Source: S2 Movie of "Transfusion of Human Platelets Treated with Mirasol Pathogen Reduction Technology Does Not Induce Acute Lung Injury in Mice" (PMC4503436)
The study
Mirasol adds riboflavin to donated platelets and illuminates them with ultraviolet light to inactivate pathogens. The authors transfuse treated or untreated human platelets into immunodeficient NOD/SCID mice and test for platelet activation, lung injury and platelet retention in the lung.

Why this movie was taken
It is the representative example of Mirasol-treated platelets; a companion movie shows untreated control platelets. Platelets stored for 5 days were labelled with CFSE (green), and 10^9 were transfused through the jugular vein into an anaesthetised, ventilated mouse that had not been primed with LPS. The living lung was imaged by two-photon microscopy. Blue is second harmonic signal from collagen, which helps show the alveolar structure. Single panel, 210 x 210 µm, 10 µm in z, one image per second for 5 min (300 frames). No clock is printed, and the exact moment of injection relative to the first frame is not stated. Scale bar 50 µm.

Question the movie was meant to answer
How do the labelled platelets behave in the imaged lung area after transfusion, and how does their number there change over time?

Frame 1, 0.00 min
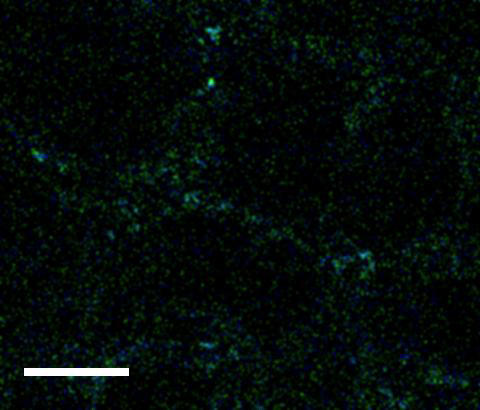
The lung is the first capillary bed that transfused platelets meet, because blood from the jugular vein passes through the right heart straight into the pulmonary arteries. Air-filled alveoli are separated here by thin septa, where collagen supports a dense mesh of capillaries only a few micrometres wide. Resting platelets, about 2–3 µm across, normally slip through this mesh within seconds. Activated platelets can expose P-selectin and open integrin αIIbβ3, so they may stick to endothelium, leukocytes or each other. Riboflavin plus ultraviolet light, like five days of storage, may push platelets toward that state. Without LPS priming, the mouse endothelium is presumably quiet, so lasting retention would point more toward the platelets than toward an inflamed vessel wall.

The lung appears to hold few or no labelled platelets yet. Faint collagen signal traces septa around dark spaces roughly 50 µm or more across, probably alveoli. Most of the brighter patches on these septa carry signal in both the collagen and CFSE channels, which fits matrix or tissue autofluorescence better than platelets. One or two compact spots with stronger CFSE-channel signal could be early arrivals, but a single frame cannot settle that. The septa therefore give a near-empty baseline, and the bulk of the 10^9 platelets has probably not reached this area.

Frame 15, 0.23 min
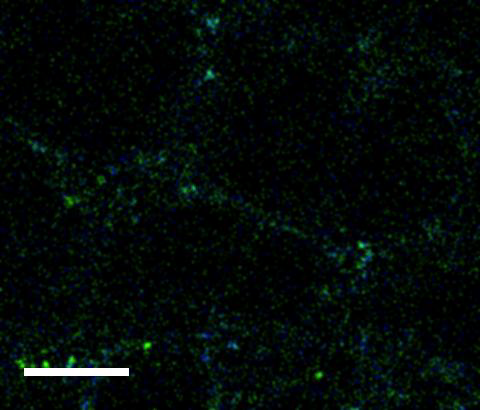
The first clear wave of transfused platelets is now entering this part of the lung's microcirculation. The septa stayed essentially empty for about 12 s. Then, within the last couple of seconds, several compact CFSE-bright, collagen-poor spots appeared: a row along one lower septum, another near a neighbouring alveolus, and one or two dimmer ones at the septal junction above. An onset this abrupt, at several sites together, fits the front of a bolus arriving through pulmonary arterioles better than slow, local accumulation. The spots measure roughly 3–4 µm, so they are probably single platelets or very small clusters. The row suggests they share a capillary path.

Arrival is not yet retention: each spot would have to hold its place over many frames to show adhesion or trapping. The compact spot on the upper septum, which I considered a possible early arrival, stays put with collagen-channel signal, so it is more likely tissue.

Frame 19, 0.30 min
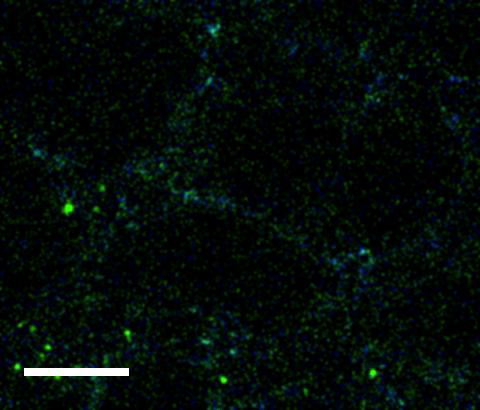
The transfused platelets are now passing through several septa at once, and most do not stay. Along the right-hand septum a pair appears, is replaced a second later by a bright, elongated spot nearer the septal junction, and is gone the second after. Isolated platelets elsewhere also last only a frame. Such turnover fits free flow through capillaries, since at one frame per second a moving platelet can cross or leave the 10 µm section between images.

Some sites behave differently. The row on the lower septum lasts about three seconds, suggesting slowed or closely following cells; its later loss is uncertain because the whole tissue settles by about 3 µm toward the scale bar. Several platelets then appear just above it. At the left septal junction, a dim spot keeps its place relative to the tissue and then brightens to roughly 5 µm. Probably another platelet joined it, or it came into focus. It is the best candidate so far for brief arrest, but a few seconds cannot establish adhesion.

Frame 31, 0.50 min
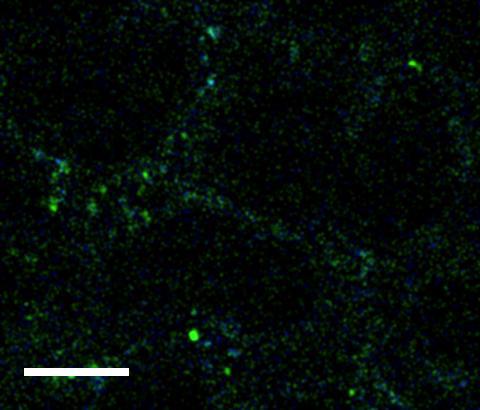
The transfused platelets now split into two behaviours: most still pass through, but a few have stopped. Beside the lower septum, a CFSE-bright body about 5 µm across appears by 0.40 min and holds its place for at least 6 s while nearby platelets come and go. It is probably a small aggregate or a platelet wedged in or stuck to a capillary wall; arrest alone cannot tell adhesion from mechanical trapping.

At the left junction, the bright body I proposed as arrested is gone by 0.33 min, so it was at most a brief pause. A dimmer spot beside it has held one place since about 0.23 min. That site carried no CFSE signal before the first wave, so it is a held platelet, probably small or out of focus, and not autofluorescent tissue. About half a dozen platelets line up below this junction at 0.47 min and have left two seconds later, consistent with a pulse through shared capillaries. Bright spots also appear successively farther along the upper septum, which could be one slow platelet or several. Delivery continues, with little lasting accumulation so far.

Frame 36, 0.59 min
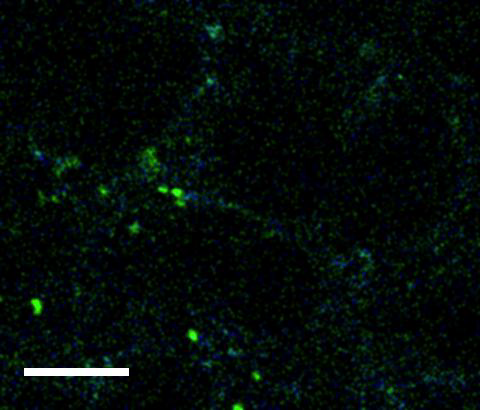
The transfused platelets are now also arriving in larger groups, and some slow at the left septal junction without clearly stopping. An elongated CFSE-bright body, roughly 9 µm long, appears below the junction at 0.52 min and stays for about two seconds. By 0.55 min several smaller spots occupy the area, and from 0.57 min two or three lie nearby on the adjoining septum. A loose cluster may have come apart and moved on, or these may be successive arrivals. A similar, longer group farther left lasts one frame; its shape could reflect platelets in file or movement during the scan.

The stopped body beside the lower septum has now held for about 11 s, while a neighbour appeared and left within a second. This strengthens the case for arrest, still without separating adhesion from trapping. A diffuse CFSE patch at the junction persists from 0.55 min, probably out-of-focus platelets. The septal junction could thus be an early site of retention, but most platelets elsewhere still clear quickly.

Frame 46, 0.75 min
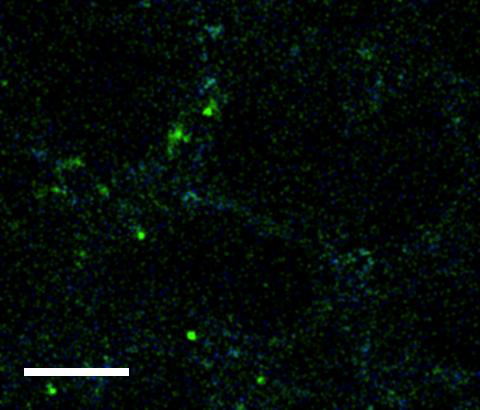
Slow and stopped platelets now make up more of what the septa hold, while fast passage continues. The body beside the lower septum has stayed put for about 21 s. Smaller CFSE-bright spots also persist through most or all of this interval: one about 30 µm farther along the lower septum, stopped since about 0.57 min, one below the left junction, one on the junction's upper branch, and the dim platelet noted earlier. They look like single held platelets, while the pair on the adjoining septum is lost within about three seconds.

Some platelets creep. One near the scale bar advances 7–8 µm over several seconds, then slows and nearly stops; the one below the junction pauses, then shifts about 4 µm. Unlike these cells, the arrested body does not move, so tissue movement is an unlikely cause. Transient adhesion or squeezing through narrow capillaries could explain both.

I proposed the diffuse junction patch as early retention, but it advances roughly 18 µm along the upper septum, with about 6 µm of that in the last second, so it is more likely slow transit, perhaps of a loose cluster or of platelets riding on an unlabelled leukocyte.

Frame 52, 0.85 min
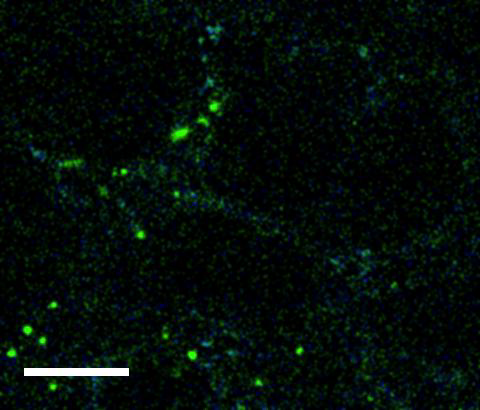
The lung is receiving a fresh pulse of transfused platelets while held ones build up along the upper septum. For most of the interval new arrivals are few. From 0.82 min single platelets appear around the left junction, and by 0.85 min four occupy an area above the scale bar that was empty two seconds earlier, with others on the lower septa. Their simultaneous arrival suggests pulsed delivery, not local recruitment.

I read the diffuse patch on the upper septum as slow transit, but it has now stalled: it holds its place for about 6 s, looking more compact, with two smaller CFSE-bright bodies beyond it. A narrow capillary segment or adhesion could be holding them; sharper focus could account for the compaction.

Arrest is also reversible. The body beside the lower septum, held for about 25 s, sits roughly 9 µm farther along by 0.84–0.85 min, while the platelet below the junction stays put. It probably slipped free and caught again, although replacement by another platelet is possible.

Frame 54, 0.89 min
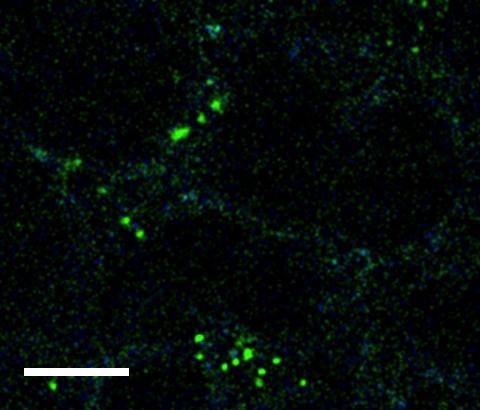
The pulse is sweeping through the capillary mesh in groups: one area empties within two seconds as another fills. Above the scale bar, the four platelets drop to three and then none. Meanwhile, the lower septum gains several spots at 0.87 min and holds about nine by 0.89 min, spread over roughly 50 µm; one of them was already stopped there since about 0.57 min. The newcomers may be crossing between connected segments, or separate groups may be arriving; one image per second cannot link them. A few platelets also appear around the upper alveolus, so delivery reaches several vessels.

Held platelets stay put through this surge. The three bodies on the upper septum have kept their places for about 8 s, which favours true stalling over slow transit, and the platelets below the scale bar and below the junction also hold. A second platelet appears about 10 µm from the latter, too briefly to call captured. The once-arrested lower body is no longer recognisable: only a smaller spot lies near its site, so it probably moved on or broke up.

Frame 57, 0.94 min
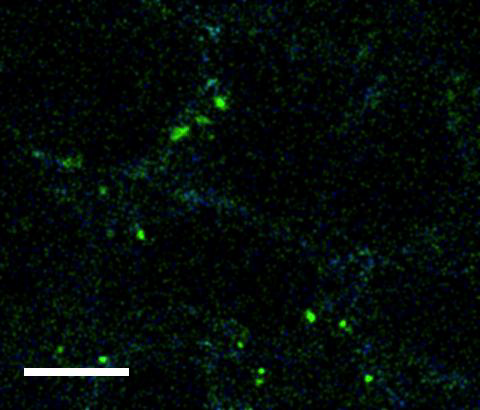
The lung clears this pulse almost at once, so passage still dominates. Of the roughly nine platelets on the lower septum, only one is left a second later, and it did not come with the pulse: it has been stopped at that site since about 0.57 min, now more than 20 s. The synchronous loss of the others suggests they were carried in flow and never adhered, and because the held cell stays sharp, a focus shift explains it poorly. By 0.94 min a neighbour has joined it. Fresh arrivals then appear farther right, including a body about 5 µm across that holds for two images.

Retention is selective and partly reversible. The three bodies on the upper septum have now held for about 11 s, and the platelet below the junction also stays. Its recent neighbour shifts about 3 µm over two seconds and is then lost, so it was never firmly captured. The slow platelet below the scale bar is missing in the last image; it probably released, though it may have left focus.

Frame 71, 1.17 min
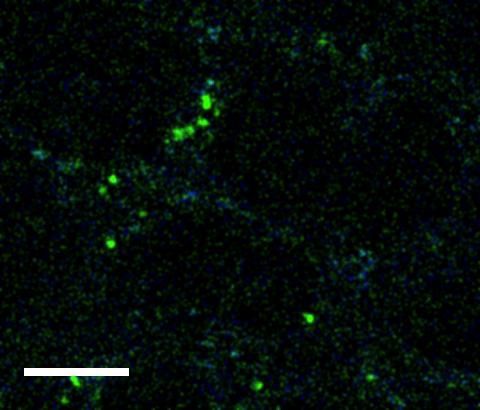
Retained platelets now make up most of what the septa hold, because fewer new ones are arriving. On the upper septum, the three stalled bodies have become a nearly continuous, beaded chain about 25 µm long. The lower body resolves into at least two parts, the middle one stays put, and the upper one creeps about 6 µm. Such unequal movement argues against simple tissue shift. Platelets may be lodging in one narrow segment or sticking to each other, but whether new cells joined is uncertain: two spots and a diffuse body nearby were gone by 1.09 min.

Retention is also spreading. The 5 µm body I saw hold for two images on the lower septum has now stayed about 14 s, and the platelet below it, stopped since about 0.57 min, has held for some 36 s. The dim platelet at the left junction has held for nearly a minute and now has a brighter neighbour. The long-held platelet below the junction leaves its site after 1.14 min; a similar one about 14 µm away may be the same cell. The slow platelet I thought released near the scale bar may instead have been hidden by it.

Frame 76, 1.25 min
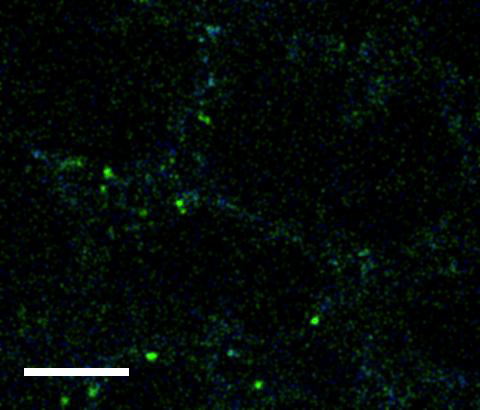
The upper septum loses most of its retained platelets within about three seconds, so even a chain that had stalled for roughly 25 s was not firmly anchored. The beaded chain is intact until 1.20 min; its lower end shortens by 1.24 min, and by 1.25 min only one small spot remains. Stepwise loss fits platelets coming loose in turn from a plugged segment or weak adhesions better than one stable aggregate leaving whole. Collagen signal on that septum and held platelets nearby persist, so a general focus shift is unlikely, though a local one could hide some cells.

The loss overlaps fresh delivery: at 1.22 min platelets appear farther up this septum, near the left junction and above the scale bar. Renewed flow may have pushed the chain free, but the timing alone cannot prove it. Meanwhile, the platelet below the junction disappears by 1.24 min, whereas the pair at the junction and two bodies on the lower septum stay. My view that retention was spreading now needs tempering: captures and releases both continue.

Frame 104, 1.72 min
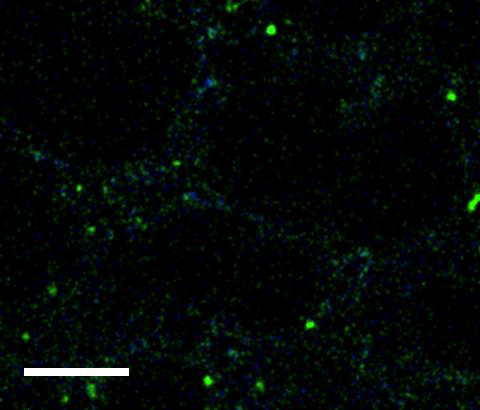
The lung's capillary bed keeps exchanging platelets instead of filling: several stay for tens of seconds while others arrive and leave. The larger body on the lower septum, held since about 0.94 min, remains near its site but is not fixed. It shifts about 7 µm one way by 1.40 min and roughly 10 µm back by 1.49 min, while the collagen and the platelet below it, held since 0.57 min, barely move. Oscillating flow around a loosely attached or wedged platelet could explain this, though replacement by another cell is possible.

Another body, held about 15 s at the end of the scale bar, starts to move at about 1.5 min, is 8 µm along by 1.57 min as a fresh group appears on the lower septa, and is gone by 1.61 min. In that same image a similar body appears about 18 µm farther along and then holds to 1.72 min, perhaps the same platelet caught again. This again links release with arriving flow, without proving cause. At the left junction the brighter member of the pair is lost by about 1.3 min, but the dim one, there since 0.23 min, stays for a total of nearly 90 s; a small spot where the upper septum begins and the two below the scale bar also persist. New arrivals by 1.72 min, including an elongated body at the right-hand septum, show that delivery continues.

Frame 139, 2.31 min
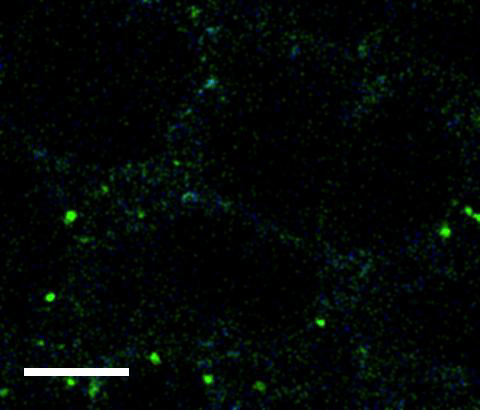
The right-hand septum now holds what is probably a platelet aggregate. I listed its elongated CFSE-bright body as a new arrival, but CFSE signal persists there for about 35 s. It bends, extends to roughly 13 µm by 1.92 min, then thins. By 2.11 min a separate body about 5 µm across sits nearby and stays put to 2.31 min. A piece may have broken off and lodged, but another platelet or cluster could have arrived, and the aggregate runs out of view.

Elsewhere, the larger body on the lower septum creeps only about 5 µm, mostly one way, suggesting weak adhesion or a tight fit. Its two neighbours hold their places, one since 0.57 min and the other since 1.61 min. A body has been held near the end of the scale bar since about 2.04 min, close to an earlier stopping place, so some segments may favour capture. Around the left junction three dim platelets hold throughout, one of them for two minutes, while brighter ones pass within a second or two, so the same vessels both retain and conduct platelets. One of the two spots below the scale bar is lost by about 2.3 min. Losses roughly balance gains, with little net accumulation.

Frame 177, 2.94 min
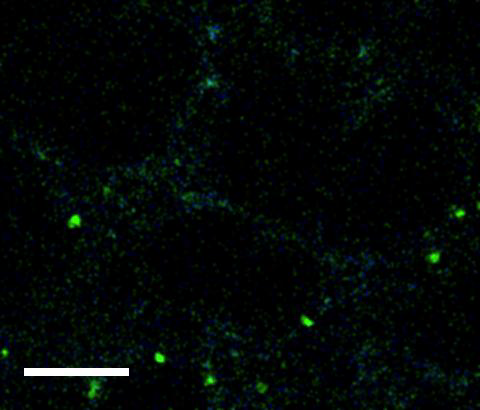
The septa now hold a small, fairly stable set of platelets, but several still shift position. The body near the end of the scale bar has stayed within a few micrometres since 2.04 min, and both lower-septum neighbours remain, one for more than 140 s. Below the left junction, a bright body pauses for about two seconds at 2.31–2.33 min and leaves; one then holds there from 2.44 to 2.94 min. This segment therefore seems to retain platelets as well as pass them. An irregular cluster nearby at 2.59–2.63 min soon leaves, and as it arrives a dim platelet held below the junction since about 1.2 min is lost.

Attachment elsewhere looks loose. The mobile body on the lower septum moves roughly 12 µm by 2.63 min, elongates, then returns most of the way by 2.84 min, probably pushed by changing flow while tethered or wedged. On the right-hand septum, the aggregate loses one part by 2.63 min, consistent with loose cohesion. The separate body beside it, held for over 40 s, changes shape at 2.84 min, and a similar body then lies about 13 µm away, probably after slipping free. The overall count changes little.

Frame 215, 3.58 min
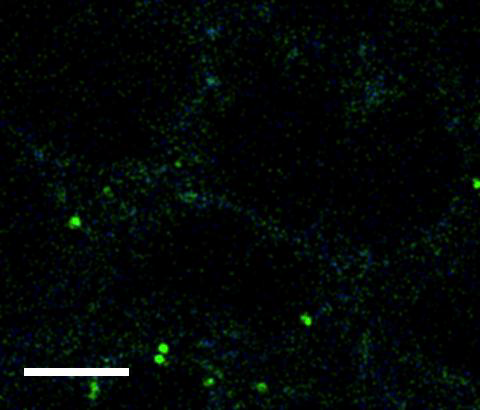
Release now dominates at the right-hand septum, while platelets lodged elsewhere become steadier. The aggregate loosens into at least three CFSE-bright pieces by 3.04 min; only a faint remnant lies nearby at 3.16 min, and none is recognisable by 3.48 min. The separate body stays put until about 3.06 min; a second later its site is empty and a similar body sits about 11 µm on, where another platelet had paused at 3.00 min. By 3.26 min a body lies a further 18 µm or so along, and it too is then lost. Stepwise escape with hold-ups at successive capillary segments would fit, but replacement by arriving cells cannot be excluded, and some pieces may have left focus.

By contrast, the previously mobile lower-septum body and both neighbours barely move for about 38 s, as does the platelet below the left junction. One of those neighbours has now held for three minutes and the dim platelet at the junction for 200 s. Firmer adhesion or tighter wedging could explain this. The platelet near the end of the scale bar has held for just over 90 s; a second lies about 5 µm away at 3.58 min, too recently to call captured. Sparse new arrivals show continuing supply, but the overall count falls slightly.

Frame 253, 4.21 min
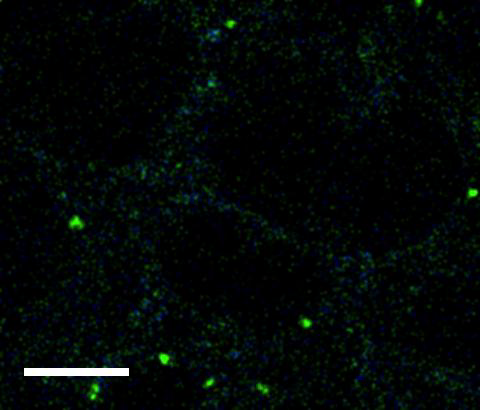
A large clump of platelets passes through this lung area while a small set of lodged cells mostly stays. From 3.60 to 3.66 min an elongated CFSE-bright mass, up to about 16 µm long, travels roughly 40 µm along the border of the upper alveolus at around 10 µm per second and is then gone. A similar mass flashes at the right-hand septum at 3.60 min. Movement this slow suggests a platelet aggregate squeezing through, or platelets on an unlabelled leukocyte.

The body below the left junction, the one near the end of the scale bar, the elongated body below the bar and the three on the lower septum keep their sites for about 38 s, shifting no more than 2–3 µm. One lower-septum platelet has held for nearly 220 s, the others for about 80 to 180 s. Tight wedging or firmer adhesion, or simply earlier loss of the loosely held cells, could explain this. Even so, the dim platelet at the left junction, held since 0.23 min, slides about 7 µm at 3.90 min and is gone a second later, so a hold of more than three and a half minutes can still end.

The second platelet beside the scale-bar body is gone by 3.60 min, so it was not captured. Release no longer dominates at the right-hand septum: a body present at 3.58 min stays there, creeping about 4 µm, though a neighbour is only intermittent. The overall number changes little.

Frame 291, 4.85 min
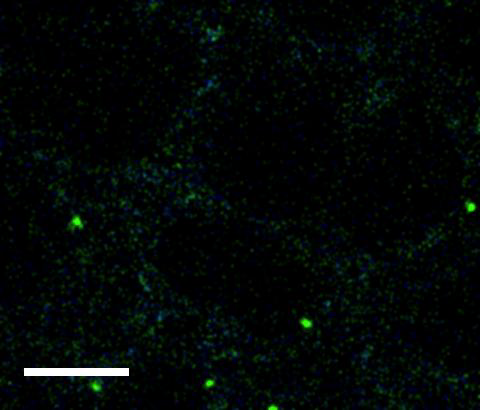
Even platelets held for minutes are now coming loose. The body near the end of the scale bar, held for about 130 s, starts to move at 4.23 min, lies some 18 µm farther along, toward the neighbouring lower-septum body, a second later, and is gone by 4.26 min. A spot that stays from 4.35 to 4.55 min sits about 22 µm away on the opposite side, so it is more likely a new arrival than the same cell. One lower-septum platelet, stopped at its site since 0.57 min, elongates at 4.63 min after four minutes there, then slides roughly 11 µm by 4.85 min, while its two neighbours stay fixed. Local release fits this better than tissue shift. The elongated body below the bar becomes a single spot, and the right-hand body creeps about 6 µm.

The platelet below the left junction has now held for about 145 s, probably wedged or more firmly adherent. Few new arrivals replace the losses, although platelets recur by the upper alveolus and along the upper septum, so passage continues. The wall of the air space below the junction has moved inward by about 10 µm, so a slight focus change could hide some cells. Only six or seven bodies remain: retention is sparse and can end even after minutes, without progressive accumulation.

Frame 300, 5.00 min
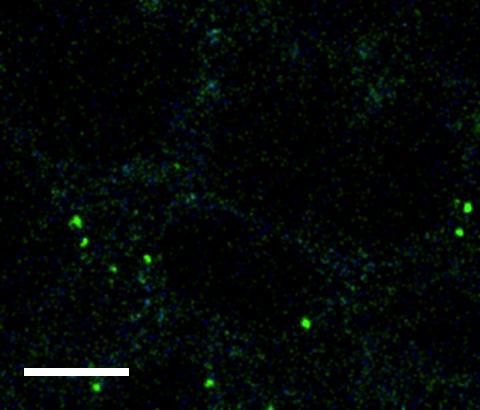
The lung is still receiving platelets at the end of the recording. A bright body crosses the upper septum in one image at 4.90 min. By 5.00 min, three platelets appear together below the left junction, spread over about 30 µm. Blood recirculates through a mouse within seconds, so these cells have probably passed through the lung before, although late release from other vessels is possible.

Another platelet settles about 11 µm from the right-hand body by 4.93 min and holds for at least 4 s, too briefly to prove capture. The long-held cells stay: the body below the left junction for about 155 s, the two lower-septum bodies fully in view for about 130 and 205 s, and the spot below the scale bar for about 225 s. Their persistence points to tight wedging or firm adhesion at a few sites.

The visible number rises from about six to ten, mainly through transit. Overall, this area shows pulsed passage, many brief arrests, a few holds lasting minutes and no progressive plugging; behaviour elsewhere in the lung remains untested here.

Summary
The lung's alveolar capillaries are the first fine vessels that jugular-injected platelets meet, and here they acted mainly as a leaky sieve that kept a small set of cells. The septa held few or no recognisable platelets for about 12 s, then the first wave arrived by 0.23 min. Further pulses followed, notably at 0.47 and 0.85–0.89 min, and most platelets left within seconds. Others arrested singly or in small groups. On the upper septum, a beaded chain stalled for about 25 s, then was lost over roughly three seconds by 1.25 min. From about 1.3 min, held cells outnumbered passing ones; some crept, shifted back and forth, or released. A probable aggregate on the right-hand septum came apart between 2.6 and 3.5 min. Several platelets held for minutes: one at the left junction from 0.23 to 3.9 min, one on the lower septum from 0.57 to 4.6 min, and others from 1.24, 1.61 and 2.44 min to the end. Adhesion and wedging cannot be separated here, and platelets were still passing at 5.00 min.

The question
The transfused platelets mostly pass through this area, while a minority arrest, some for seconds and some for minutes. Their number rises from near zero (0.00 min) to about ten by 0.59 min and about fourteen at 1.17 min, with brief surges (0.89 min). It is about ten at 2.94 min, falls to about six near 4.85 min, and returns to about ten at 5.00 min. Bodies held for 15 s or longer build up to about ten by roughly 1 min, stay at seven to ten until about 4.2 min and fall to about five, so they persist without progressive accumulation. In the companion untreated movie the first wave is larger but only one or two bodies remain after 2.5 min. This suggests longer retention of treated platelets, but it compares one field each, and the control tissue drifts. The answer is clear for one thin optical section over five minutes and only partial for the lung: platelets can leave focus, and the injection time is unknown.

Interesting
1. Some releases coincided with arriving platelets (0.84, 1.22–1.25, 1.57–1.61 min), perhaps because flow surges dislodge them. Others, such as 2.84 and 4.63 min, came with few arrivals, and across fourteen releases the excess of passing platelets was no more than chance could give. Confidence is low. Faster imaging with a plasma dye and recorded heartbeat and ventilation would test this.

2. Platelets stopped repeatedly near the same sites, below the left junction and near the end of the scale bar. Narrow segments, resident leukocytes or host platelets could favour capture. In LPS-primed SCID mice, UVB-treated human platelets were held in the lung mainly by mouse platelets and little by neutrophils, and were not sequestered without LPS (PMC3446987). Confidence is moderate for recurrence, low for cause. Labelling vessels, neutrophils and both platelet species, then mapping arrests across many fields, would separate these.

3. Attachment varied widely: groups came apart and one lower-septum body moved about 10 µm and returned, yet single cells nearby stayed within a few micrometres for up to four minutes. Weak cohesion with firm wedging or adhesion at a few sites would explain both. Species mismatch, such as reduced binding of human GPIb to mouse von Willebrand factor, might weaken adhesion. Confidence is moderate for the two behaviours, low for mechanism. Blocking P-selectin or αIIbβ3, or using mice carrying human-compatible von Willebrand factor, would test it.

